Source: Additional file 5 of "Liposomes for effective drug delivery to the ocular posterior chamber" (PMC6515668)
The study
The authors load two plant compounds, berberine hydrochloride and chrysophanol, into liposomes with or without a PAMAM G3.0 dendrimer coat, as a possible treatment for age-related macular degeneration. They test uptake, transport, safety and protection against oxidative stress in cultured cells, rabbits and rats.

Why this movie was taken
It is the model group of the in vitro anti-ROS test, the comparison for cells given drug suspension, uncoated liposomes or coated liposomes. Human retinal pigment epithelial cells (ARPE-19) were exposed to 200 µM H2O2 for 24 h; the model group is presumably H2O2 without drug, though the paper does not spell this out. Cells were loaded for 20 min with DCFH-DA, a probe that fluoresces green when oxidised, used to report intracellular reactive oxygen species. Single panel, one field, from a long-term live-cell imaging analyzer. Four frames, about three distinct; frame interval not stated. Scale bar 300 µm; field 1.70 x 1.27 mm.

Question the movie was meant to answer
What is the level of green ROS-probe signal in the model-group cells, and does it change over the recording?

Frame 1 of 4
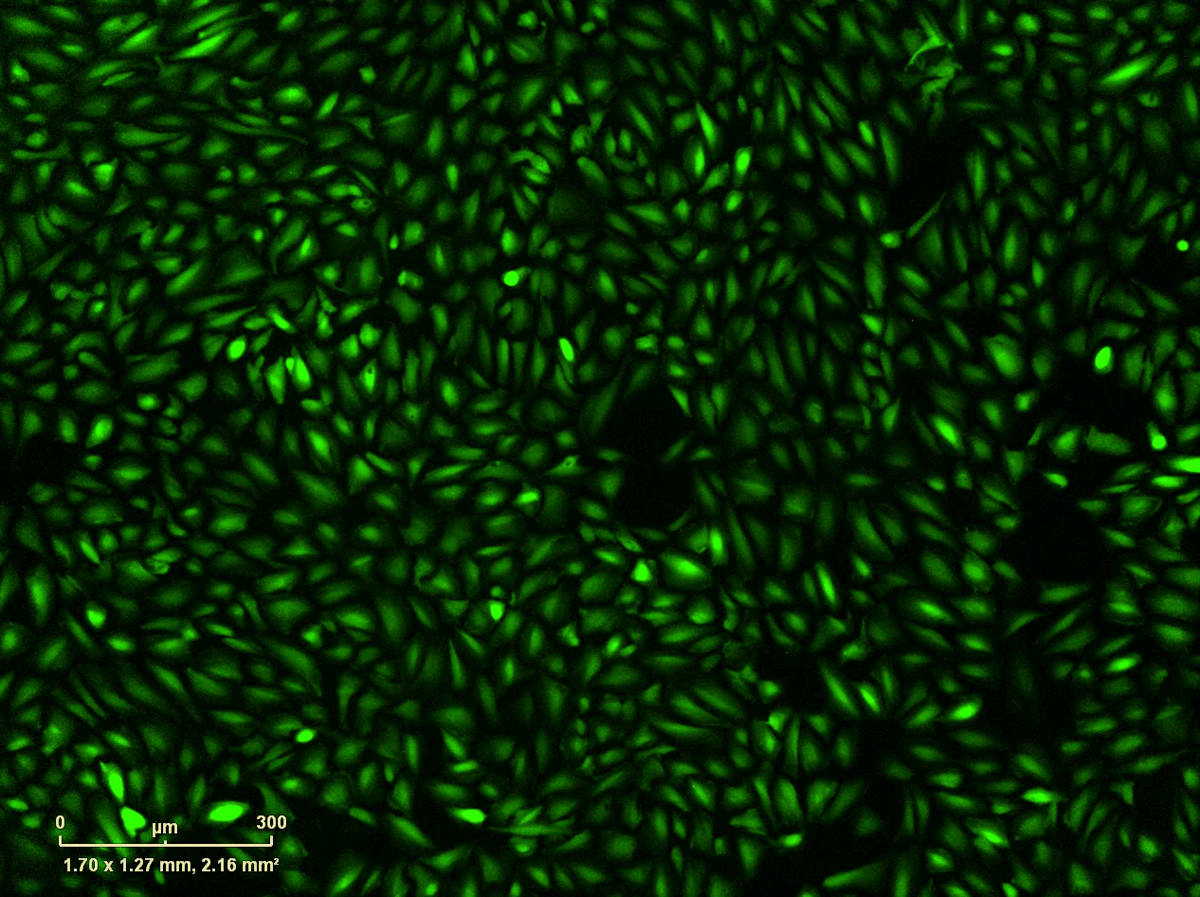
ARPE-19 cells stand in here for the retinal pigment epithelium, the layer that nourishes photoreceptors and digests their shed outer segments under high oxygen and light, where oxidative damage contributes to macular degeneration. Added H2O2 enters such cells partly through aquaporins; catalase, peroxiredoxins and glutathione peroxidase remove it, while what escapes can react with iron to form harsher radicals. DCFH-DA also crosses the membrane, is cleaved and retained by esterases, and becomes fluorescent DCF when oxidised, mainly by peroxidase- or iron-derived oxidants rather than by H2O2 itself. This presumably drug-free group sets the oxidative load that the liposomes must lower.

Nearly every visible cell already holds oxidised probe, diffusely through its body, at a low to moderate level that varies between neighbours. A scattered minority is far brighter; several are compact or rounded, so they may be more stressed and detaching, although a thicker cell also shines brighter. Most cells remain spread, spindle-shaped to polygonal, in a nearly confluent sheet, and retaining DCF suggests largely intact membranes. The dark gaps may be places where cells were lost to peroxide, but uneven seeding or unlabelled cells would look the same. Without an untreated control, this signal cannot be called elevated.

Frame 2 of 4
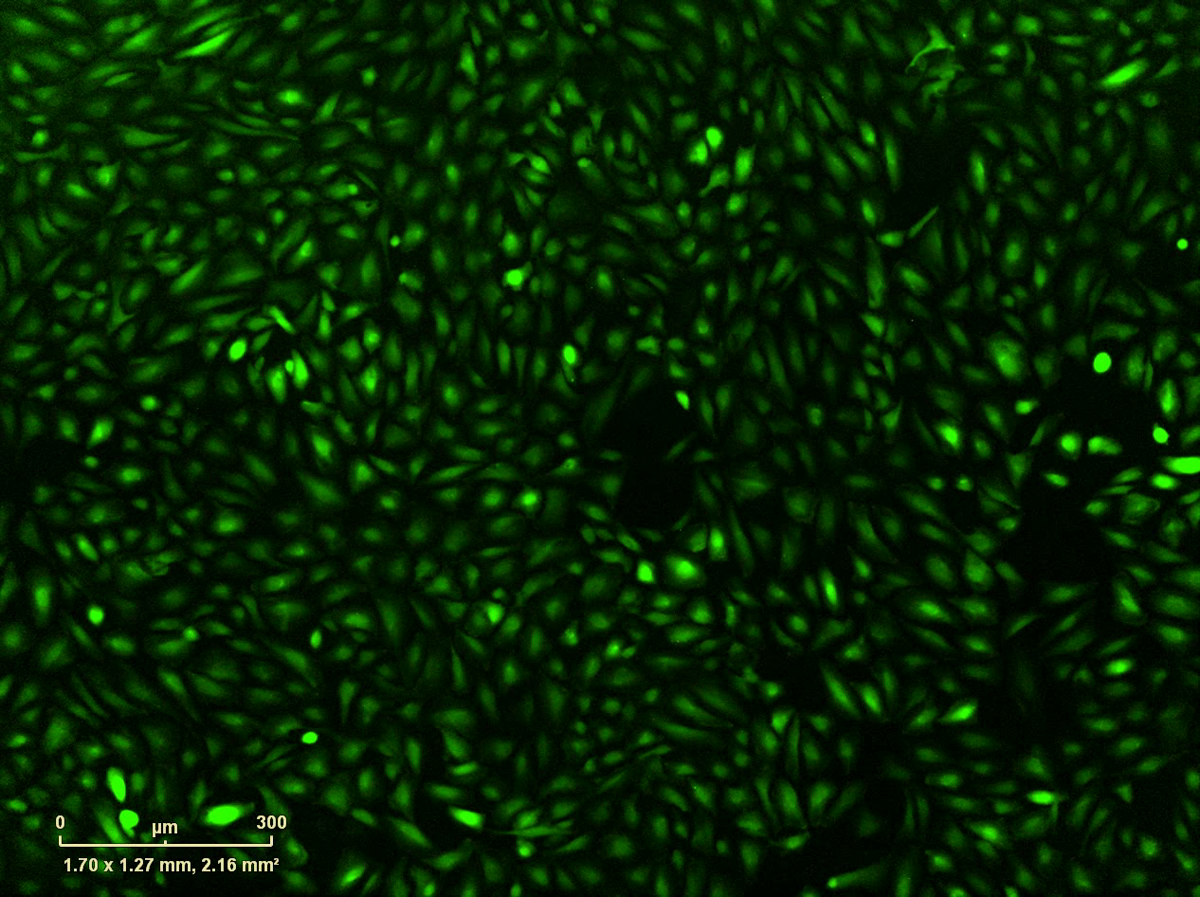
ARPE-19 cells across the sheet are already losing oxidised probe: a typical cell has dropped by about a quarter while keeping its place, and few brighten. At least two well-separated spread cells have gone dark altogether while their neighbours stay, so membranes are no longer intact everywhere; each probably ruptured or detached. A faint haze begins to rise between cells toward one edge of the field, which fits DCF leaving cells. Hepatocyte lines lose about half their DCF within 20 minutes (PMC8147027), so the fall need not mean less oxidation; bleaching and slight focus softening could add to it.

Against this trend, a minority pull in and round up. Beside the gaps, a bright oval cell has become nearly circular, and two spread neighbours have shrunk into compact, brighter bodies. Elsewhere, two adjacent spindle cells have each become a bright, rounded cell, so this is not one cell dividing. Peroxide may drive actomyosin contraction, as it does in PC12 cells (PMC5348499), and some may be entering apoptosis; mitotic rounding could explain a few. In the two gap-side neighbours the total signal is nearly unchanged as the area shrinks, so they brighten mainly by packing the same DCF into a thicker body.

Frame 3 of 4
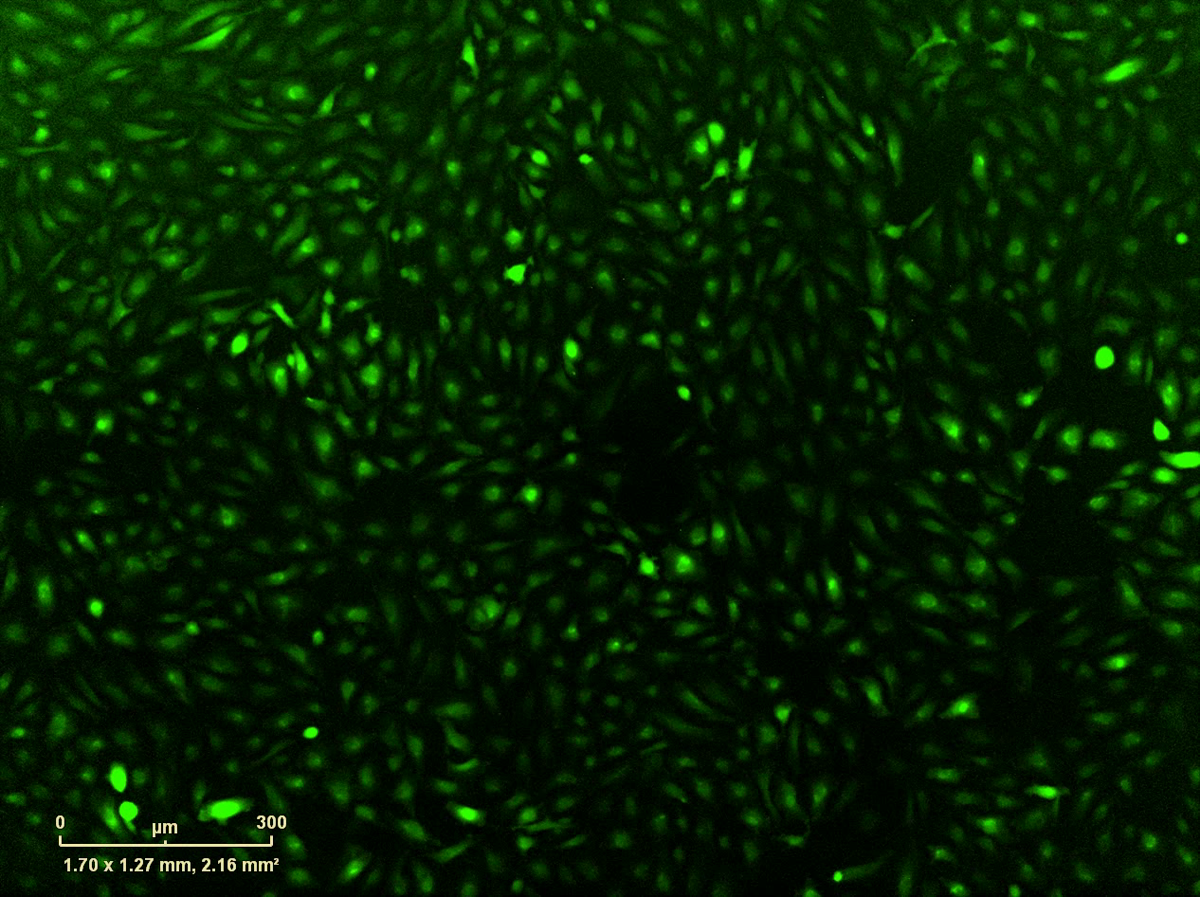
ARPE-19 cells go on losing oxidised probe: a typical spread cell now holds about half of what it held at the start, and its signal narrows toward the thicker cell centre. The haze between cells thickens toward the same edge of the field but not in the middle of the sheet, which fits DCF leaking or being exported into the medium, though uneven background light, bleaching or focus could contribute. The fall therefore does not show that peroxide stress has eased.

At least eight more cells have lost their signal altogether. One large, broad cell near a gap leaves a dark patch; the others are scattered through the sheet, their neighbours still in place. Such all-or-none loss is not the slow dimming seen elsewhere, and these cells probably ruptured or detached. Contraction also continues: a few cells become brighter and angular with short spikes, probably retraction fibres still holding the substrate.

The brightest compact cells stay bright, though many sit at the display ceiling, which would hide a moderate loss. One of the two rounded spindle cells has flattened and dimmed again, and the two compact neighbours beside the gap broaden slightly, so contraction was not always a step toward death.

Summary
ARPE-19 cells trap the cleaved probe, and oxidants formed downstream of peroxide convert it to fluorescent DCF. The signal therefore reflects accumulated oxidation minus dye loss, not H2O2 at that moment. No clock or interval is given, so times are frame numbers.

In frame 1, nearly all visible cells in an almost confluent sheet hold low to moderate DCF, and a scattered minority are much brighter. By frame 2, most cells have already dimmed by about a quarter, two have gone dark, and a faint haze has begun in part of the field; against this trend a few cells round and brighten, including some beside cell-free gaps. By frame 3, a typical cell holds about half its starting signal, the haze has thickened, and at least eight more scattered cells have lost their signal entirely. Many of the brightest cells stay bright. Some contraction appears reversible.

DCF leak or export probably contributes to the fall, with bleaching as an alternative. The sheet stays largely in place: about one cell in a hundred disappears, with no mass detachment.

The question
The movie answers this partly. Nearly every visible cell carries DCF signal, mostly low to moderate, with a few very bright cells (frame 1). The signal does change: it falls steadily, to about three quarters by frame 2 and about half by frame 3, apart from brightening in some contracting cells. Frame 4 repeats frame 3, so there are only two steps of change and the rate is unknown.

The three drug-group movies dim too, to roughly a third to a half of their starting signal, so the fall is not specific to this group and is no sign that ROS eased here. In their first frames typical cells are dimmer than in this group, least so with drug suspension and most with coated liposomes. That order fits less oxidation with drug, but with one field per group and unknown loading times and display settings it is only suggestive. Without an untreated control, the movie cannot show that peroxide raised the signal.

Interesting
1. Some bright cells are elongated and spread, and stay bright through frame 3. Rounding alone is therefore unlikely to explain the bright minority; they may differ in iron, peroxidase, esterase or antioxidant capacity. Moderately sure, though several are at the display ceiling. Test with a ratiometric sensor such as roGFP2-Orp1 or HyPer7, with a volume dye.

2. Cells that start brighter keep a larger share of their signal (about 60%, against 45% in the dimmest), whether compact or spread. Bright cells may have weaker DCF export, or keep oxidising new probe. The pattern is fairly clear, although display scaling could contribute; the cause is a guess. Test with MRP inhibitors, medium fluorescence measurements and a reduced-illumination control.

3. Scattered single cells lose all signal between frames while their neighbours only dim, and several others contract, at least one of which then flattens again. Death may strike cell by cell, with contraction sometimes survivable. Low to moderate confidence, given few cells and possible division. Test by tracking cells in phase contrast with annexin V and a membrane-impermeant dye, with or without ROCK inhibition.

